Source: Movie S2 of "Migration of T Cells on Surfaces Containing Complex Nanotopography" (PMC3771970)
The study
The authors make polymer (PUA) surfaces carrying nanoscale zigzag ridges and grooves (ridges 350 nm wide, grooves 700 nm wide, 300 nm high) with different side lengths and turning angles, coat them with the integrin ligand ICAM-1, and film how mouse T cells move on them.

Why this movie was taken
It is one of the representative examples of cell behaviour where the zigzags turn. Cells are DO11.10 CD4+ T cell blasts, with no inhibitor mentioned for this movie. Side length is 60 µm and turning angle 45°, the sharpest used. Imaging is differential interference contrast (grey, no fluorescence shown), single panel, 40x objective. Individual ridges are not the cue to look for: zigzag sides of different orientation appear as darker and brighter bands, and the boundary between bands is the 'interface', the line of turning points. Frames are 15 s apart; the printed clock (min:sec) runs from 00:00 to 06:15. Scale bar 20 µm.

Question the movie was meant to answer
What does a T cell do, in shape, path and speed, when it meets an interface formed by sharp turning points?

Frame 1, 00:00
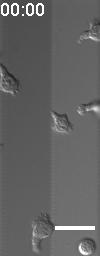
These are activated CD4+ T cells crawling on ICAM-1, which they grip through the integrin LFA-1. In crawling T cells generally, branched actin pushes out a thin, broad front, while myosin II contracts the back and gathers it into a narrow tail, the uropod. Nanoscale ridges tend to bias the front to advance along them, a response called contact guidance. With a ridge-groove period of about 1 µm, a cell 10 µm wide covers roughly ten at once, so a cell straddling the interface samples two conflicting orientations. The experiment asks whether it turns with the ridges, crosses over them, stalls or reverses.

The cells begin in different states. The central T cell is spread flat and angular, with one pointed corner reaching the interface and most of its body on the brighter side; it has no obvious single tail, so its polarity is uncertain. Near the bottom, another cell touches the interface from the darker side and is clearly polarised, with a broad, ragged, probably leading edge opposite a thick tail, which suggests it is moving roughly along the boundary. The nearby round cell is barely spread and probably weakly adherent. Direction and speed cannot yet be judged from a single frame.

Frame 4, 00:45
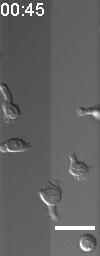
The central T cell has resolved its polarity and is following contact guidance away from the interface: the corner that touched the boundary proves to be its rear, now a narrow uropod dragging behind a rounded body. It travelled about 24 µm in 45 s (roughly 31 µm/min). Bands about 24 µm wide with 60 µm sides imply ridges lying 22-24° from the interface, and this cell's path is tilted about 21°.

The lower cell has crawled obliquely out of the darker band, about 17 µm, and now straddles the interface. Its ragged front still advances, but its heading has swung from oblique to nearly parallel with the boundary. The ridges fold back sharply here, so following them would require a near-reversal; probably its established actin front and contractile rear outweigh the conflicting cues, at least so far.

Guidance is only a bias: a newly arrived T cell has come into the darker band over its other edge, the next line of turning points, and crawls almost straight toward the interface, cutting across the ridges with its rear still on that line. The round cell stays nearly in place, consistent with weak adhesion.

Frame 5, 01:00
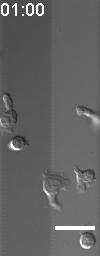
The T cell on the interface is neither reversing nor stalling: it keeps crawling along the line of turning points, about 6 µm in 15 s (roughly 23 µm/min). Its body flattens and its front splays, with one corner on the darker side and ragged protrusions reaching into the brighter band. Probably actin is now pushing along both ridge orientations at once, with no side yet winning. The uropod has slid onto the brighter side but remains single and opposite the front, so polarity holds.

The T cell that was heading straight across the ridges has lost its elongated shape. It pulled in its rear and rounded up with little forward gain. That rear had just come off the line of turning points it entered over, and the front of the upper cell has closed to about 3 µm, so the turning points behind it, the approaching neighbour or a spontaneous contraction could each explain the rounding. The interface ahead, still about 11 µm away, did not stop it.

The central cell slows to about 20 µm/min and turns angular, its uropod shortening and a lobe bulging to one side, so its well-resolved polarity has loosened. The upper cell advances broad-front first, uropod trailing, along the far edge of the darker band, where it overlaps the next line of turning points.

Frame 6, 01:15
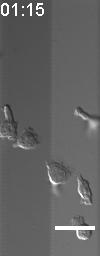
The interface T cell drifts into the brighter band without folding back with the ridges. It advances another 6 µm or so (about 24 µm/min) and most of its body now lies on the brighter side, though one corner still touches the boundary. Its front leans slightly into the brighter band, closer to its original heading than to the new ridge direction, so persistent polarity is probably outweighing the cue. A sideways shift of a few micrometres is not yet a crossing. The rear has drawn in, leaving a short tail blurred out of focus, probably a uropod lifted off the ICAM-1.

The central cell's loosened polarity was brief: it is a spindle again, tilted about 17-20° from the interface, matching the inferred ridge direction.

The cell that had rounded up has flattened again and moved about 5 µm toward the interface, so its rounding was a transient pause. Its small tail now lies against the front of the upper cell, so contact may shape what it does next. The long-stationary round cell has moved about 5 µm and pushed out a broad lobe, probably gaining adhesion and polarity.

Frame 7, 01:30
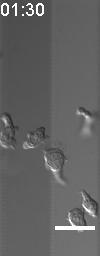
The T cell at the interface is tracking the line of turning points: its body drifts back until roughly a third lies on the darker side. It keeps its pace, 6-7 µm in 15 s (about 25 µm/min). If the inferred ridge orientations are right, both bands steer a cell with this heading back toward the boundary, which could hold it there. Its uropod is now long and blurred beyond the focal plane, probably lifted off the ICAM-1, so polarity remains strong. In human effector T cells the rear does hold ICAM-1 less firmly than the front (PMC8058417).

The central cell keeps its narrow rear and moves about 7 µm, some 20° from the interface, along the inferred ridges. The formerly round cell is now spread and crawls about 6 µm, passing close beside it in the opposite direction, so guidance sets an axis, not a direction.

The cell that had paused has come free of the upper cell it touched. It re-elongates obliquely, pointing away from that neighbour, and advances about 4 µm, its ragged front nearing the interface. The contact may have helped set this new heading.

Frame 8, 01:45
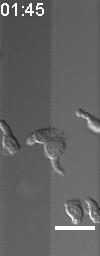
The T cell that had paused in the darker band has now reached the turning points, but another cell is already there. Its front has spread about 8 µm and appears to extend over the interface into the brighter band, while its rear gathers into a rounded, slightly blurred knob that barely moves. Protrusion is outrunning retraction, probably because actin is pushing the front faster than myosin pulls in the rear.

Its lamella now meets or overlaps the front of the T cell tracking the interface, so their margins cannot be fully separated. That cell still gains about 6 µm (25 µm/min), its uropod trailing, so contact has not yet slowed it. Any later turn could reflect the collision as much as the ridges.

The leftmost cell, now a wedge with a ragged leading end, is a second cell travelling along turning points. Since the start it has kept its visible body within about 5 µm of the next line, at the far edge of the darker band, moving at about 17 µm/min in the opposite direction to the tracking cell. At that line the zigzag folds the other way, so ridges on both sides would again steer it back. Part of it lies outside the field, so its exact position on the line is uncertain. The two lower cells separate, still heading opposite ways.

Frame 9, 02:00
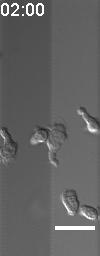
The T cell tracking the turning points keeps going through the encounter: it gains about 5 µm (roughly 20 µm/min), with a broad front ahead and its long uropod still trailing. Its polarity survives contact, and most of its body now lies just inside the brighter band.

The newcomer now sits on the darker side as a compact body about 9 µm long, beside the boundary, with its rear hardly moved. It has apparently pulled back its lamella, though some of the spread margin I assigned to it may have been its neighbour's front. Contact, conflicting ridges or spontaneous contraction could each explain this, so it is not clean evidence of turning-point repulsion.

The central cell has reached the next line of turning points, at the other edge of the brighter band. It got there by crawling about 47 µm since the start, at about 18° to the interface, close to the inferred ridge axis, which is the clearest contact guidance so far. At that line it shortens and rotates steeply across the ridges. The formerly round cell lies close against it, so contact again confounds the cue. That cell elongates behind a clear lamella and advances about 5 µm obliquely toward the interface, near the inferred ridge axis. The leftmost cell advances behind its ragged end along its own line, confirming that end as its front.

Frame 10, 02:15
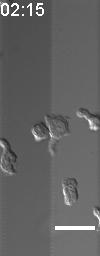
The T cell on the interface keeps tracking the turning points, and touching its neighbour does not deflect it. Its body and its thinning uropod each advance about 5 µm (roughly 20 µm/min), while its front flattens into an angular sheet about 11 µm wide. One corner reaches over the boundary and the rest spreads into the brighter band, so actin is probably still pushing on both ridge orientations.

The newcomer stays rounded against this cell and shifts only about 2 µm, with no distinct front. It has stalled at the boundary, but contact remains as plausible a cause as the ridges.

The formerly round cell swings from oblique to nearly parallel with the interface and gains about 5 µm behind a blunt lamella. Its old neighbour is passing out of view at the next line of turning points, with only a knobbed, narrowing part, probably its uropod, still showing; whether it crosses that line or follows it cannot be seen. The leftmost cell advances about 6 µm, still overlapping the line of turning points at the darker band's far edge.

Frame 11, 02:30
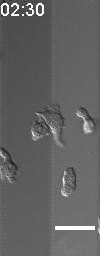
The T cell tracking the turning points is now rotating its axis across them. Its front advances about 5 µm and builds a thin, ruffled lamella, and one corner reaches about 5 µm further into the darker band, while its uropod swings about 5 µm the other way, into the brighter band. Front and tail are now tilted about 20° to the interface, close to the ridge axis inferred for the brighter band. Guidance could produce this tilt, but so could stretching around the neighbour pressed to that flank. It still has one front and one tail, so polarity is kept.

It leans toward its neighbour, which argues against contact repulsion, though adhesion could be pulling it that way. The stalled newcomer spreads again along that flank but barely moves.

The formerly round cell gains about 5 µm (20 µm/min), nearly parallel to the interface. The T cell deeper in the brighter band shifts its bulk around a narrow waist without clear net travel. The leftmost cell keeps advancing, about 4 µm, along the far line of turning points.

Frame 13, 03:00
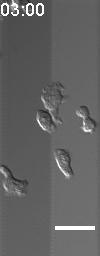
The T cell on the turning points keeps tracking them rather than crossing. Front and uropod each gain about 11 µm in 30 s (roughly 22 µm/min), and its body still straddles the interface. It withdrew the corner reaching into the darker band within 15 s. Its uropod bends sideways, then shortens, probably as myosin pulls in a poorly attached rear.

The stalled newcomer becomes a smooth oval and shifts about 4 µm, keeping pressed against that tail. Its renewed movement shows that the stall was temporary, but ridges and contact remain inseparable.

The formerly round cell ruffles its front and turns toward the interface, gaining about 10 µm. Its axis lies about 20° from the boundary, again matching the inferred brighter-band ridges, and its front has nearly reached the turning points.

The leftmost cell turns off the line of turning points it had followed. It extends a point into the darker band, toward the interface, then broadens it into a front, cutting more steeply across the band while its tail stays near the line. The two-lobed cell stays put with a tight waist; contraction, division or two touching cells could explain this.

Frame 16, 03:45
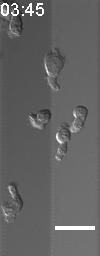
Two cells at the turning points now behave differently. The T cell tracking them continues, gaining about 16 µm in 45 s (22 µm/min) with ruffled front and single uropod intact. The formerly round cell comes within 1-2 µm of the interface, nearer with its flank than with its tip, and turns away: its axis swings from about 20° toward the boundary to a similar tilt away, across the inferred ridges. This began before visible contact with its two-lobed neighbour, so the interface may have prompted it; reaching that neighbour, it rounds, keeping its tail.

The newcomer separates from the tracking cell's tail yet stays stalled, so continuing contact is not required. It extends a partly blurred, ragged process away from the interface, possibly a reversing front.

The leftmost cell swings its lamella back while still about 10 µm from the interface, and its front returns to the line of turning points at the band's far edge. Its excursion across the darker band was therefore brief; band guidance or the line beside it could have drawn it back. The two-lobed cell widens its waist and rotates as one body, favouring transient constriction over division.

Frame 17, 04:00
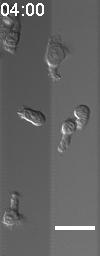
The T cell that stalled at the turning points is now reversing. The ragged process it extended away from the interface has become the front of an elongated body, its tip advancing about 6 µm while its blunt opposite end pulls back about 3 µm, leaving a similar gap at the boundary. Actin protrusion has probably been rebuilt on the side away from the interface, with contraction drawing the rest after it. Its axis lies roughly 60° from the boundary, steeper than the inferred ridges, so this is a repolarisation rather than a turn along them. Its earlier neighbour contact leaves the trigger uncertain.

The tracking cell gains about 5 µm, still straddling the interface with its uropod behind.

The formerly round cell presses against its neighbour yet gains about 5 µm, still tilted away from the boundary; contact has not stopped it. That neighbour has largely lost its waist, further weakening division. The leftmost cell draws its uropod into a straight stalk nearly parallel to the interface behind a compact, ragged front.

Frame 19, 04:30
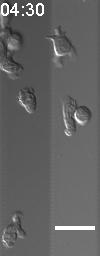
The T cell tracking the turning points is losing its steady advance. Its body gains about 4 µm along the boundary, then stops and shifts into the brighter band. Its broad lamella shrinks to a narrow protrusion, and a thin spike still crosses the interface beside a taut, concave margin. Probably the front has partly collapsed while adhesions on the darker side hold against contraction. The uropod, short and out of focus, still marks the rear.

The reversing cell does not continue away from the interface. Its new front was withdrawn and replaced by one pointing nearly parallel to the boundary, so the 04:00 heading was transient. It covers about 8 µm in 30 s, some 8 µm from the turning points.

The formerly round cell straightens and slides past its neighbour, its front gaining about 11 µm, so contact does not block it. That neighbour rounds into one sphere, arguing against division. The leftmost cell advances about 8 µm, leaving a side arm where its front had been wider.

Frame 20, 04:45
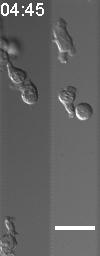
The T cell that had been tracking the turning points has let go of the darker band and rebuilt a broad front. The spike across the interface is gone and its concave flank has straightened, so those last adhesions probably released. Its front gains about 4 µm, while its stubby uropod mostly swings into the brighter band. The whole cell now lies just inside the boundary, tilted roughly 15-20° toward it, near the inferred ridge axis. The front collapse was therefore a brief stumble, without loss of polarity.

The formerly round cell pulls its rear in about 9 µm while its front gains about 5 µm. It becomes shorter, with transverse folds, probably membrane slack from this contraction, and leans toward the interface again, about 4 µm away.

The once-reversing cell rounds as its narrow end withdraws about 4 µm. A tailed T cell crawling in from behind now touches it, adding contact as a possible influence. The leftmost cell has largely absorbed its side arm.

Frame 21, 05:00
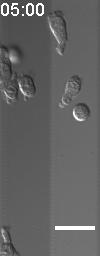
The T cell on the interface has returned to tracking the turning points after slipping into the brighter band. Its front gains about 4 µm and fans out again, and one corner reaches just over the boundary. Its short uropod follows by a similar distance (roughly 17 µm/min), so actin protrusion and rear contraction are working together again after the stumble.

The formerly round cell turns away from the boundary a second time. Its body moves about 6 µm, while its uropod releases from the spherical neighbour and swings about 5 µm toward the interface. This tilts the axis roughly 30° away, across the inferred ridges. Its front was still about 4 µm short of the turning points, so a rear swinging free as adhesions released explains the turn at least as well as repulsion.

Three T cells now crowd together in the darker band, making identities uncertain. The once-reversing cell is probably the oval one with a ragged front and small tail, repolarised nearly parallel to the interface and about 7 µm from it. The leftmost cell is leaving the field, its rear advancing about 5 µm.

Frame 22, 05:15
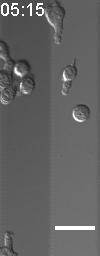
The T cell tracking the turning points has its full stride back: body and uropod each gain about 5 µm (roughly 20 µm/min). Its front overhangs the darker band by about 2-3 µm while the rest stays in the brighter one. The stubby uropod is drawn out into a slim tail, probably because the front pulls ahead of still-attached rear adhesions.

The formerly round cell changes shape without stopping. Its broad front gives way to a compact, rounded body with one thin spike about 4 µm long, and a waist sets off its tail. Body and rear still advance about 5 µm, so contraction probably carries it while lamellar protrusion lapses. Its axis swings back to within about 15° of the interface, so the second turn away was short-lived.

In the darker band, the blurred body above the cluster is probably now the sharply focused round cell touching the oval one. It has come down into the focal plane, but a round outline shows no spreading, so firm attachment is not shown. The oval cell shortens and loses its ragged front but barely moves; contact again confounds any effect of ridges.

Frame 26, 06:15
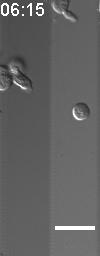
The T cell on the turning points tracks them until it leaves view: its uropod stays within about 3 µm of the interface and advances at roughly 20 µm/min. As it leaves, the tail appears to shed a small remnant that stays in place on the brighter side, about 2 µm from the line, probably membrane held by a last adhesion. For this cell, the sharp turns produced sustained travel along the boundary, neither stopping nor reversing it.

The formerly round cell speeds up to about 35 µm/min, first nearly parallel to the interface. A ragged lobe then opens on its interface-facing flank, and its path swings about 25° toward the boundary, near the inferred ridge axis, while the uropod lags sideways. Probably actin protrusion moved to that flank and the body followed. The lobe opens toward the tracking cell's departing tail and comes within 2-3 µm of it, so the other cell could have drawn it as well as the ridges. Its flank ends at the interface, outcome unseen.

In the cluster, the oval cell breaks symmetry, extending ragged processes and then becoming a spindle. It points about 45° toward the interface but against the inferred darker-band ridges, so neighbour contact may be dominating. The round cell above it blurs again, so it probably remains poorly attached. The spherical cell barely moves.

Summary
Activated CD4+ T cells grip ICAM-1 through LFA-1. In T cells generally, actin pushes a broad front and myosin II draws in a uropod, while nanoridges bias the heading. By 00:45 one polarised cell had crawled obliquely from the darker band onto the interface. It then tracked the turning points for about 5 minutes, averaging about 20 µm/min, through contact with a neighbour (01:45-02:30). It slowed and its front partly collapsed around 04:15-04:30, then fanned out again by 05:00, with one uropod throughout.

The field also holds parts of two more lines of turning points, one at each side. The leftmost cell travelled along one of them in the opposite direction at about 17 µm/min, leaving it only briefly (03:00-03:30). The central cell crossed the brighter band at about 18° to the interface and reached the other line by 02:00. A newcomer entered the darker band over a line of turning points, rounded as its rear came off it (01:00), reached the interface at 01:45 and stalled beside the tracking cell. It began to reverse at 04:00, then lost that heading. An initially round cell polarised by 01:30, came within 1-2 µm of the interface and turned away by 03:45, turned away again at 05:00, then returned to it by 06:15.

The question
The movie answers partly. The T cells met the sharp turn in different ways. One tracked the boundary with its front often splayed over both bands (01:00, 01:30, 02:30), at undiminished speed except around 04:15-04:45. The leftmost cell tracked another line, though partly outside the field. The newcomer came over one line within about 45 s, then stalled, rounded and briefly reversed at the next (02:00-04:00), where contact confounds the cause. One veered off 1-2 µm short (03:45), just before meeting a neighbour. No cell visibly folded back along the new ridges, and at the central interface none continued into the opposite band. Crossing is possible on the same geometry: the cell in companion Movie S1 passes over in about 45 s at a similar speed. So few encounters, shared with collisions and spontaneous shape changes, cannot give frequencies or an average speed change; ridge directions are also inferred, not seen.

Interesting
First, the turning points may act as a guiding track for one heading. At the central interface both bands would steer the tracking cell back to the line; at the darker band's far edge the fold is inverted, and the leftmost cell tracked that line the opposite way. The central cell, moving opposite to the tracking cell, instead left the interface along the ridges. All three fit, but the formerly round cell's turn away does not. Confidence is moderate, from few cells. Filming many isolated cells approaching from both directions at several turning angles would test this.

Second, the rear may help choose direction. The tracking cell's uropod often blurs out of focus, probably lifted (01:15-01:30), and uropods of effector lymphocytes are often detached on ICAM-1 (PMC8058417). The formerly round cell turned as its uropod released (05:00). Where T cells climb 5 µm ramps, myosin light chain gathering on one side of the head-tail junction usually coincided with a turn to that side within 25 s, and turning depended on MLCK more than ROCK (PMC5599526). Confidence is moderate for release, low for causation here. Interference reflection imaging with F-actin and myosin reporters would show which end moves first; MLCK and ROCK inhibition could be compared.

Third, the two-lobed cell lost its waist and became a nearly stationary sphere (02:30-04:30). This could be transient constriction followed by weak adhesion; confidence is moderate against completed division, low for mechanism. Membrane and DNA labels, with longer filming, would separate constriction, mitotic rounding and two touching cells.

